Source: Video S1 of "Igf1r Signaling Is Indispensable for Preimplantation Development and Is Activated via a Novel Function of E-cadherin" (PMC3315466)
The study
The authors replace E-cadherin in mouse embryos with chimeric cadherins, made of parts of E-cadherin and N-cadherin expressed from the E-cadherin locus, and test what each part of the molecule does in preimplantation development.

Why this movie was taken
It follows homozygous EcNc embryos, whose only zygotic cadherin from this locus has the extracellular part of E-cadherin joined to the transmembrane and intracellular part of N-cadherin, with an HA tag. Embryos from heterozygous intercrosses were isolated at E2.5 (described as precompacted morulae) and cultured untreated in KSOM droplets under oil at 37°C and 7.5% CO2. A homozygous mutant is filmed together with a control littermate; other embryos are partly in view. The frames carry no labels, so which embryo is the mutant is unsure. Greyscale images without fluorescent markers, single panel. One picture every 15 min for 24 h; the file has more distinct frames than this implies, so time per frame is unsure. No clock or scale bar is visible.

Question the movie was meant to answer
How do embryos with this chimeric cadherin develop in culture from the morula stage, compared with a control littermate?

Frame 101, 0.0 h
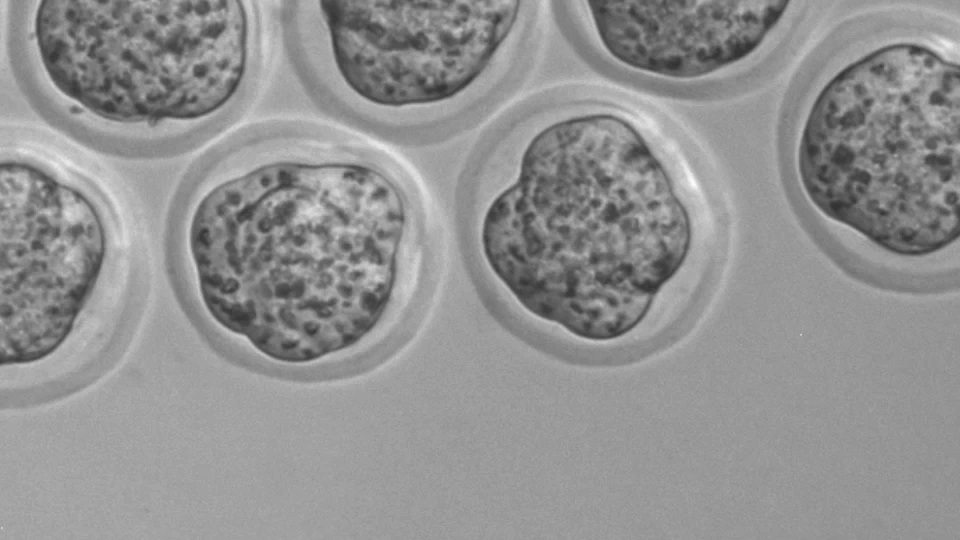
Each embryo is a ball of blastomeres enclosed in its zona pellucida, the glycoprotein shell visible as a clear ring around the cells. In normal mouse embryos, E-cadherin joins neighbouring blastomeres from about the eight-cell stage: its extracellular part binds the same molecule on the next cell, while its cytoplasmic tail recruits catenins that connect to actin. Adhesion and cortical tension then flatten the cells together (compaction). Outer cells become polarised, sealed trophectoderm that pumps ions and water inward, opening the blastocoel.

The EcNc chimera keeps E-cadherin's binding face but carries N-cadherin's transmembrane and intracellular parts, so the film asks whether that combination can support these steps. Maternal E-cadherin left from the egg may still contribute early on.

Although described as precompacted, the embryos already look at least partly compacted: their blastomeres press into a common mass, with few cell borders distinguishable. Of the two whole embryos, one has shallow notches and an internal curved boundary, while its neighbour keeps deeper clefts between bulging cells, suggesting less complete flattening or recent division. That difference cannot assign genotype. No embryo in view has a clear cavity, and the dark cytoplasmic granules are probably lipid droplets and vesicles.

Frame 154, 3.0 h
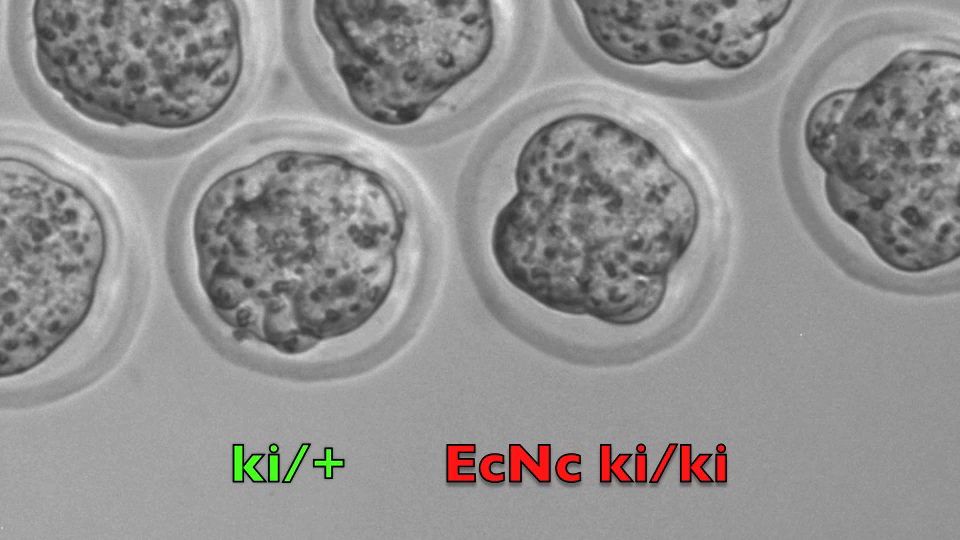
Blastomeres in both embryos bulge out of the compacted mass, most likely as they round up for division. The labels now identify the embryo with deeper clefts as the EcNc homozygote and its neighbour as the heterozygous control, so the genotype left open earlier is settled.

In the homozygote, the clefts become shallower over the first hour, then one cell protrudes from about 1.6 h, is narrow-necked by 2.0 h and is largely drawn back by 2.5 h. Another bulges elsewhere from about 2.2 h and begins to flatten by 3.0 h. The control opens a notch beside one lobe at 0.7-0.9 h that fills in again, and from about 2.2 h several cells bulge along one side; small rounded profiles remain there at 3.0 h. Neighbouring embryos bulge too, so this is not specific to the mutant.

Mitotic cells generally stiffen their cortex and reduce spreading on neighbours, then flatten again; chromosomes are not visible here, so division is inferred. The homozygote's cells can evidently still adhere, through EcNc, residual maternal E-cadherin or both. Neither embryo has a clear cavity.

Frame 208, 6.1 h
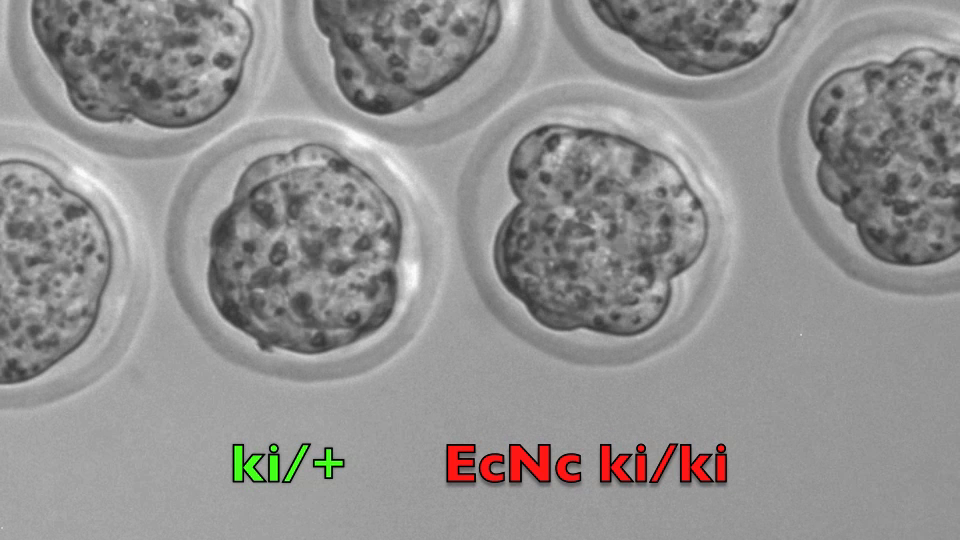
The homozygote's blastomeres keep rounding out of the mass and partly flattening back, probably as they divide out of step. One cell protrudes on the side away from the control at 3.5–4.1 h and is largely reabsorbed by 4.6 h. At 4.6 h a small round cell stands beside a larger one where a single broad lobe had been. This is probably a division, and the two spread into a common lobe by 6.1 h. Another bulge, bounded by a deep notch, is distinct by about 4.8 h and persists.

The control draws in its earlier bulges by about 4.1 h. Already from 3.8–4.1 h a curved boundary sets off a pale cap on one side, which stands out further at 4.6–5.2 h and is lower by 6.1 h. It is probably one or more outer cells overlapping the main mass rather than a blastocoel.

Re-flattening shows that adhesion and cortical tension still operate in the homozygote, but its deep clefts leave it less evenly compacted. Weaker coupling of EcNc to the cortex could explain this, as could repeated divisions; a lobed neighbour of unknown genotype urges caution. Neither embryo has a clear cavity.

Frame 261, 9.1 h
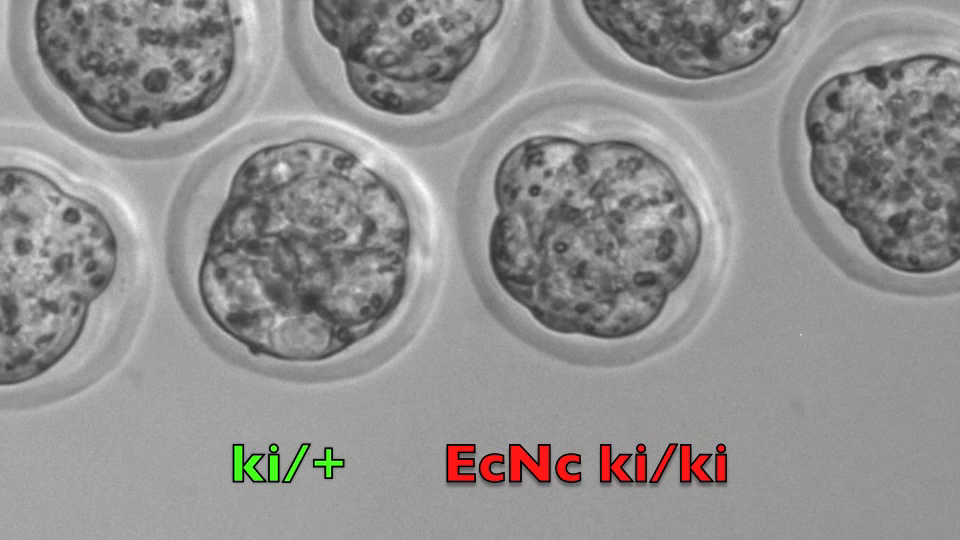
The control is probably starting to make blastocoel fluid, while the EcNc homozygote is still compacting. From about 8.1 h, pale, granule-poor areas and sharp internal boundaries appear in the control. By 8.6–9.1 h a smooth pale oval lies at the pole opposite its earlier cap, and the embryo is about 5% wider than at 8.3 h. This fits outer cells driving ions and water inward behind tight junctions; in other mouse embryos, fluid first collects in many microlumens between cells, which coarsen into one cavity (PMC8445475). The oval could instead be a vacuole or a nucleus, so growth and merging are needed to confirm a cavity. The pale cap blends into the mass by about 7.7 h, supporting spreading outer cells.

The homozygote's clefts become shallower, especially after 8.1 h, leaving a rounder but scalloped mass. EcNc and any residual maternal E-cadherin therefore permit substantial compaction, weakening the idea of a lasting failure to flatten. It does not enlarge, and shows only a faint pale area with a curved boundary under its flank facing the control at 9.0–9.1 h. This may be a first fluid space or just a granule-poor part of a cell, so it could be slightly behind the control rather than unable to pump.

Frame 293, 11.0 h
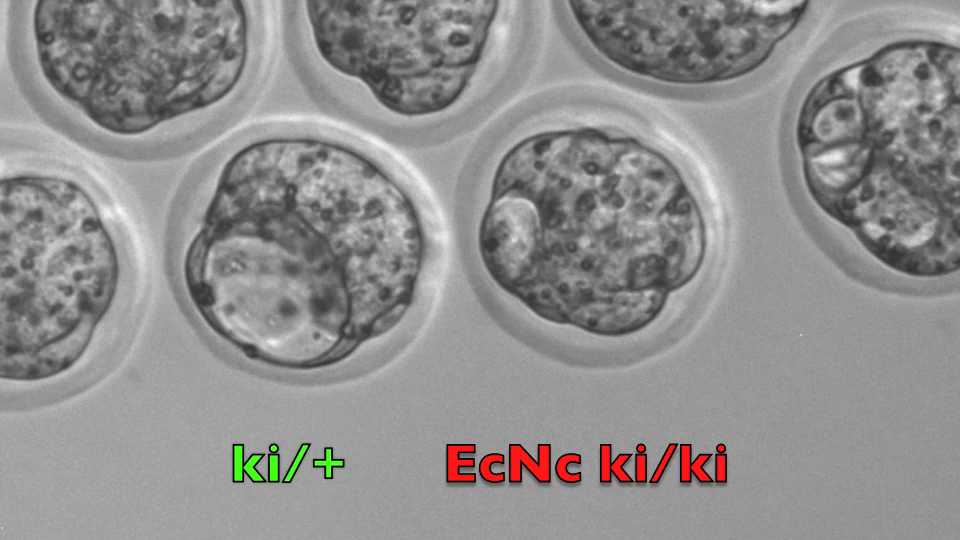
The control has opened a blastocoel. Between 9.4 and 9.8 h the pale oval and the clear areas beside it blend into one region, which then clears and rounds up by 10.7–11.0 h. A thin outer layer encloses it on one side and the main cell mass bounds it with a sharp curved edge on the other. This growth and merging favours a fluid pocket over the nucleus or vacuole considered earlier. The embryo also widens, as expected if sealed trophectoderm is retaining pumped fluid under pressure. The dark spots over the cavity are probably granules in cells above or below it.

The EcNc homozygote now shows its first clear compartment, beginning soon after the control's: the curved boundary under the flank facing the control sharpens at 9.6–9.8 h, encloses a distinct area by about 10 h, and brightens into a smooth pale oval at 10.5–11.0 h. Some fluid transport therefore probably works, with a late or slow start rather than a long delay, but the oval could be an intracellular vacuole or a small pocket between cells. The embryo barely enlarges and stays notched. An embryo of unknown genotype forms several such compartments, so this pattern cannot yet be tied to EcNc.

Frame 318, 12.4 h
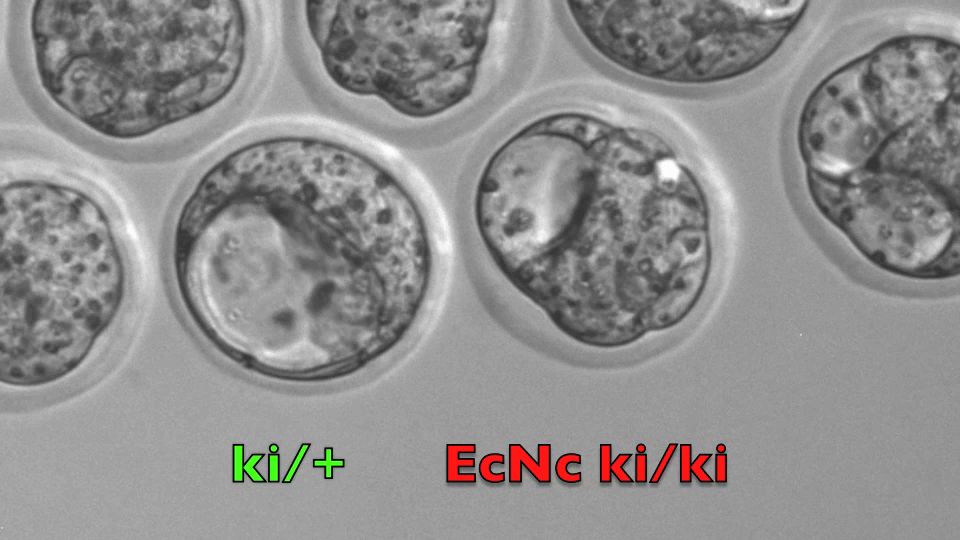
The EcNc homozygote is now accumulating fluid quickly, which makes a simple delay behind the control more likely than an inability to form a cavity. Its clear compartment hardly changes until 11.2 h, then grows steadily into a large, smooth-edged space by 12.4 h. A thin outer layer covers it on one side and the cell mass curves around it on the other. This favours a blastocoel fed by ion pumping and osmotic water flow, with outer junctions tight enough to hold the fluid. A giant vacuole inside one stretched cell remains possible, since membranes are unlabelled. The embryo widens slightly but stays notched on the far side, where a small, highly refractile pocket appears at 11.7 h and persists, possibly trapped fluid between cells.

The control's cavity also expands; its notches smooth out and it presses closer to the zona, as expected from rising pressure stretching the trophectoderm. The neighbour of unknown genotype still has separate, enlarging compartments, so fluid pockets do not always merge promptly.

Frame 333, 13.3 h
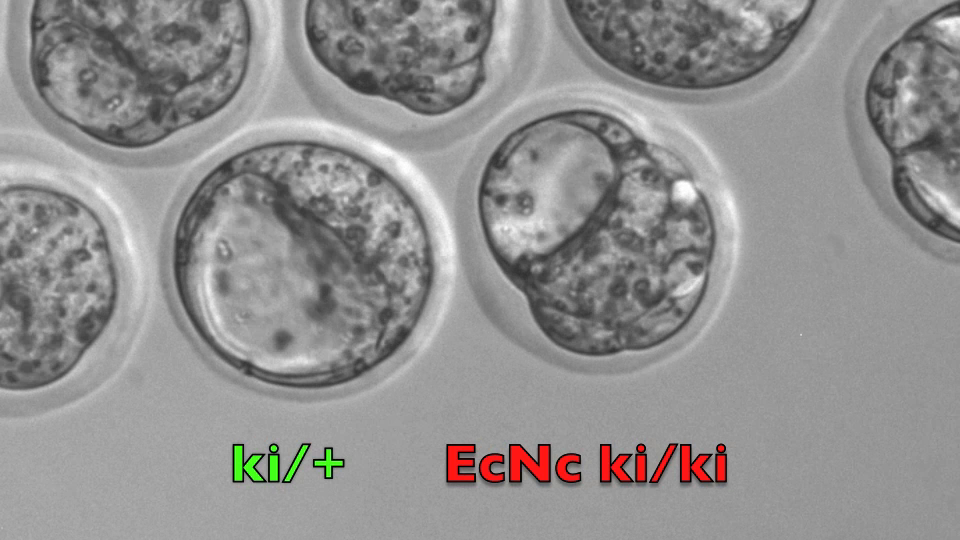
Both labelled embryos keep inflating, but the EcNc homozygote's pressure seems to be shaping it less evenly. Its cavity broadens and rounds up through the interval, pushing the curved boundary further into the cell mass, so fluid is still entering faster than it leaks out. Meanwhile the flank facing the control, nearly straight at 12.4 h, develops a notch between the fluid-filled dome and the cell mass, which bulges beyond it. Perhaps the fluid is confined by a few outer cells, or by one vacuolated cell, rather than stretching a continuous trophectoderm around the embryo. Rounding cells beside the notch could also produce it. The small refractile pocket persists on the opposite side without joining the cavity, and from about 12.7–12.9 h a second bright sliver opens further along that flank beneath a rounded cell, so fluid probably now lies in more than one space.

The control's cavity expands modestly, and its boundary with the cells straightens as they gather towards one pole, the likely future inner cell mass. Its outline stays smooth and close to the zona.

The multi-compartment neighbour abruptly shifts position at about 13.0 h, so its changed appearance cannot be read as development.

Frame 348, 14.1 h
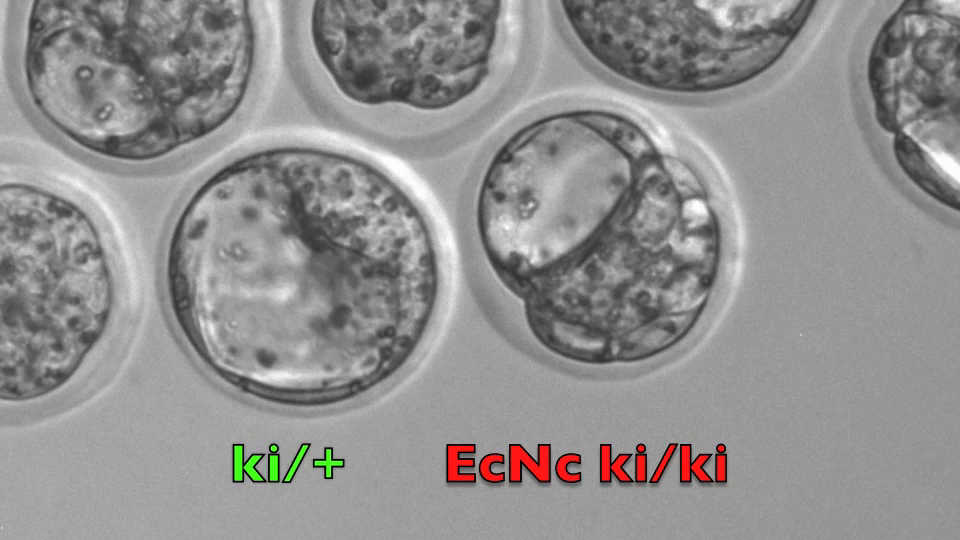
The control is enlarging its blastocoel while its remaining cell mass is confined to one pole. From 13.5 h the clear space extends further along the embryo's wall, and by 14.1 h the cells' edge has drawn back into an angled wedge, the presumptive inner cell mass. The whole embryo widens slightly against its zona, so a sealed trophectoderm is probably still holding pumped fluid under pressure. Some of the boundary's changed shape could also come from slight rotation.

The EcNc homozygote is dividing its fluid among several compartments. Its main cavity grows modestly, but the notch remains. A flat clear crescent appears along the far edge of the cell mass at about 13.8 h and thickens by 14.1 h, when a second rounded pocket also shows beside the refractile one. This weakens the simple-delay reading: EcNc cells can accumulate fluid, but perhaps do not join as one epithelium around one lumen. Separate intercellular pockets or vacuolated cells would both fit.

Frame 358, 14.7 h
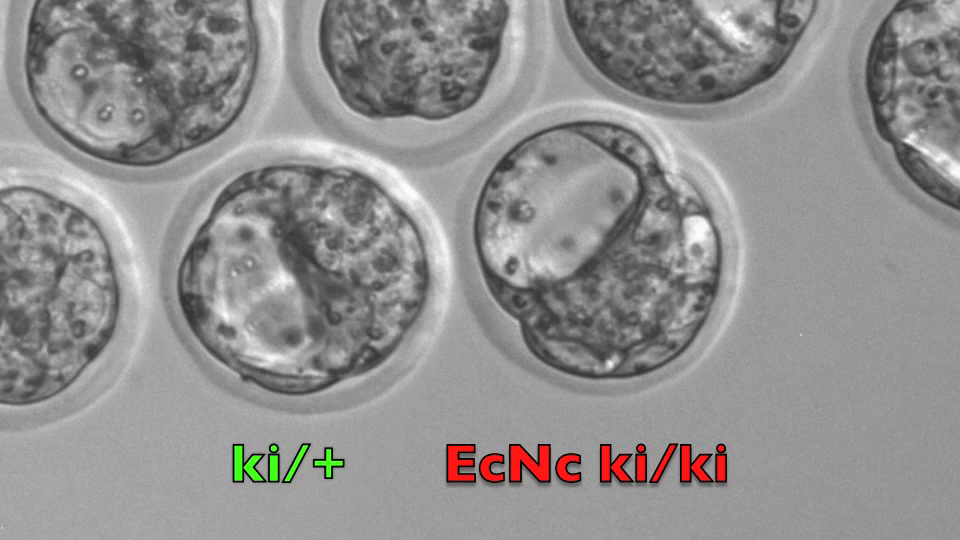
The control's blastocoel partly collapses, most likely because pressurised fluid leaks out through the trophectoderm. Its cavity already looks narrower at 14.4 h, but the whole embryo is still about 1% wider than at 14.1 h, so cells spreading over the cavity or slight rotation fit better than an early leak. Then, within a single picture step ending at 14.7 h, the embryo shrinks by about a tenth in diameter, the cavity contracts, the outer cells bulge into a scalloped outline and a gap opens beneath the zona. Loss this fast suggests tense cells recoiling as a junction gives way, rather than pumping merely slowing. In other mouse blastocysts such collapses are common and usually followed by refilling; stretched or dividing cells that loosen their junctions are a likely cause. It therefore need not mean damage.

The EcNc homozygote keeps its main cavity and still widens slightly, so that compartment remains sealed. Its notch persists, and the refractile pocket lengthens while the rounded pocket beside it is no longer distinct, perhaps because they merged. The far crescent is less clear, so its growth is not sustained.

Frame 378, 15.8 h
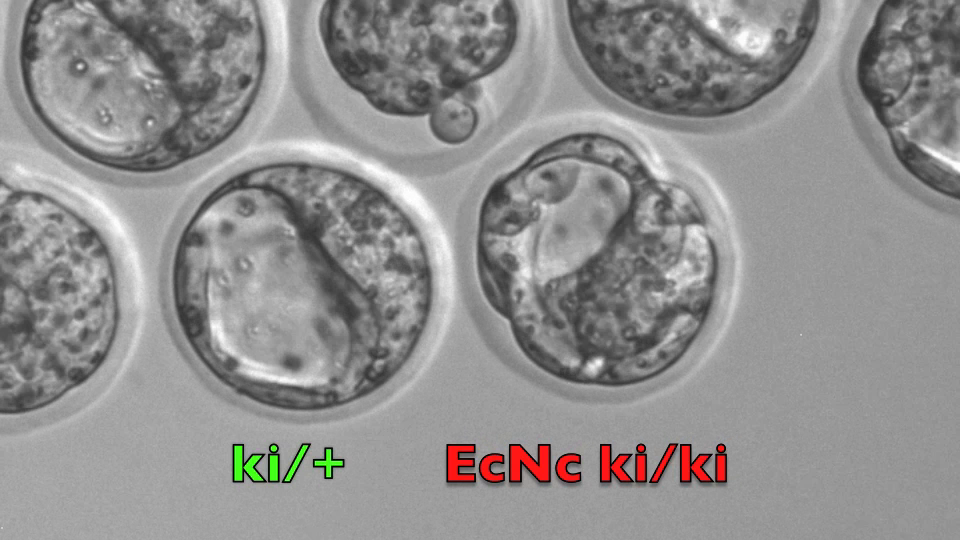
The control has resealed its trophectoderm and is refilling, so the earlier collapse was a transient leak rather than lasting damage. Its scalloped outline smooths from about 15.1 h, and by 15.8 h a larger cavity presses the embryo close to the zona again, with the presumptive inner cell mass spread as a crescent along one side.

The EcNc homozygote now loses volume from its main cavity. This begins abruptly between 15.1 and 15.3 h and continues to 15.8 h, while the outer wall facing the control thickens into several granular profiles, as stretched cells would when tension falls. That favours a lumen bordered by several cells over one giant vacuole. Yet a smooth boundary now separates the shrunken cavity from clear areas in this wall, so some fluid may have moved into neighbouring compartments rather than leaking out. The control shows that one collapse is not a mutant trait; refilling is the test.

A neighbour of unknown genotype pushes out a small sphere from 15.1 h, either a bleb or a poorly attached cell.

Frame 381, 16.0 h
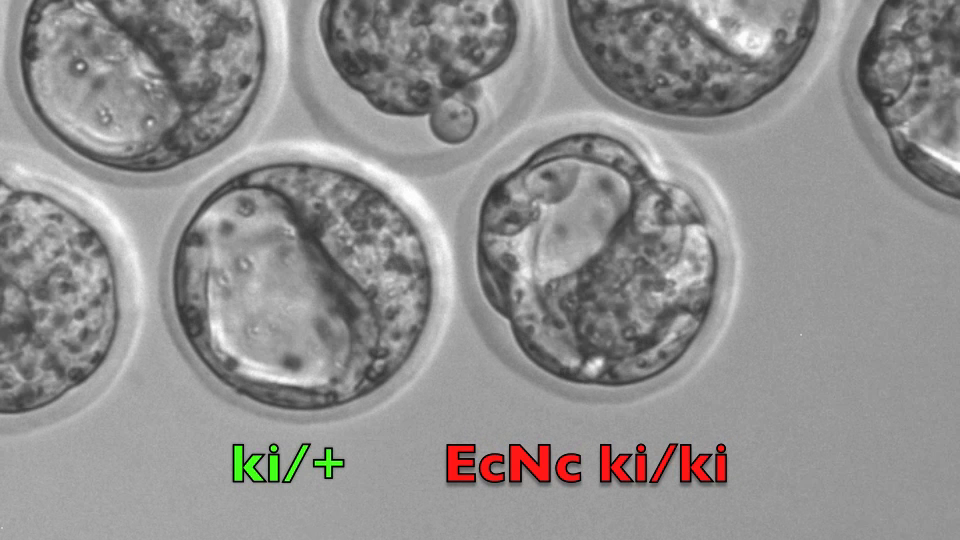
Neither labelled embryo visibly changes. Even the cytoplasmic granules and the small sphere beside the unlabelled neighbour keep their positions, although living cells usually shift a little. The same picture is probably being held or repeated, so this stillness is not evidence that pumping, leakage or cell movement has paused.

The question of whether the EcNc homozygote can refill its main cavity therefore stays open. Its cells still border a reduced cavity and separate clear areas within a notched outline, whereas the control's trophectoderm surrounds one large blastocoel and keeps a smooth contour against the zona. That contrast fits EcNc cells holding fluid without organising it reliably around a single lumen, but one homozygote caught after a loss of volume cannot separate a lasting defect from a temporary collapse.

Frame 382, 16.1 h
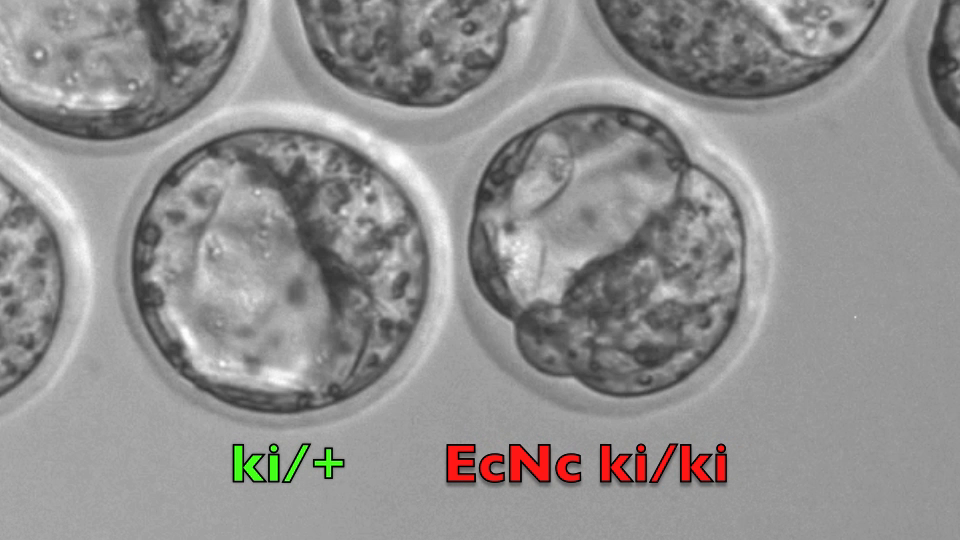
The EcNc homozygote again has a large main cavity, so its lumen can reopen after losing volume. The cavity now takes up far more of the embryo than before, and the cell mass is gathered towards the opposite pole. The refractile pocket is no longer visible, so it may have drained, merged or been displaced. Organisation is still uneven, with an oval profile within the cavity, a separate clear area beside it, notches on both flanks and a dark cell bulging at the one near the control, either rounding up or poorly integrated.

The refilling itself was not recorded. The embryos, their zonae and the gaps between them all abruptly look roughly 15% larger, so the picture itself was enlarged here, and some unrecorded time has probably passed. Allowing for that, neither embryo has clearly changed in outer size. The homozygote's larger cavity could therefore come from fluid in its wall compartments rejoining the lumen and cells moving aside, as well as from newly pumped fluid; resealing is likely but not proved. The control keeps one large blastocoel within a smooth trophectoderm.

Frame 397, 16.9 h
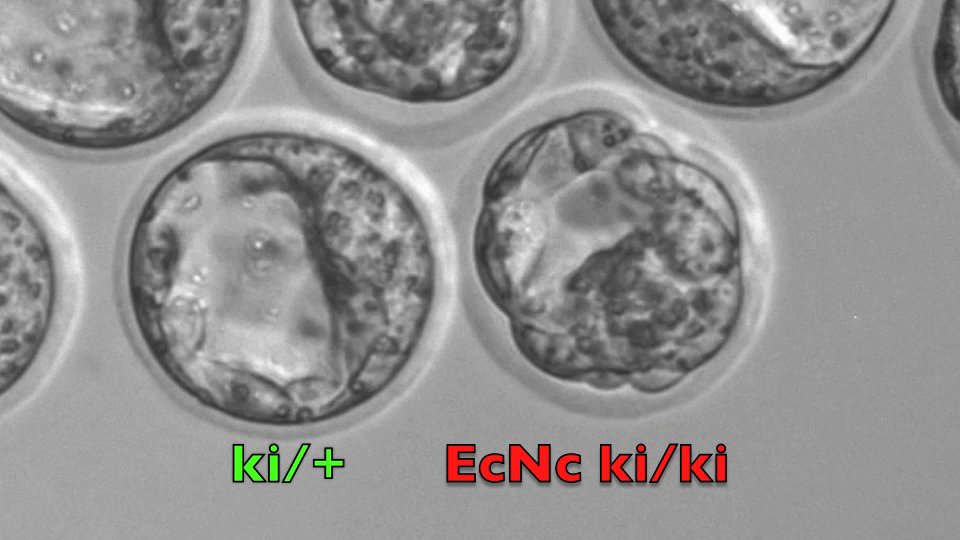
The EcNc homozygote first smooths under pressure, then loses cavity volume again. The dark cell bulging at the notch near the control flattens into the mass between 16.2 and 16.6 h. This favours temporary rounding, perhaps for division, over poor integration. Its cavity stays large through 16.8 h, and the embryo even widens slightly, so the seal holds that long. By 16.9 h the cavity has narrowed, the embryo is about 3% narrower, the wall is thicker, cells bulge into a scalloped contour, and a deep indentation opens on the flank away from the control. The change falls within a single picture step, which fits a junctional leak followed by recoil of stretched cells. Repeated loss suggests that EcNc cells hold fluid but withstand pressure less reliably, though the control also collapsed once.

The control enlarges slightly, and its presumptive inner cell mass flattens further against one side as the blastocoel widens. A rounded profile in its cavity at 16.3–16.5 h is gone by 16.6 h, possibly a bleb from the trophectoderm.

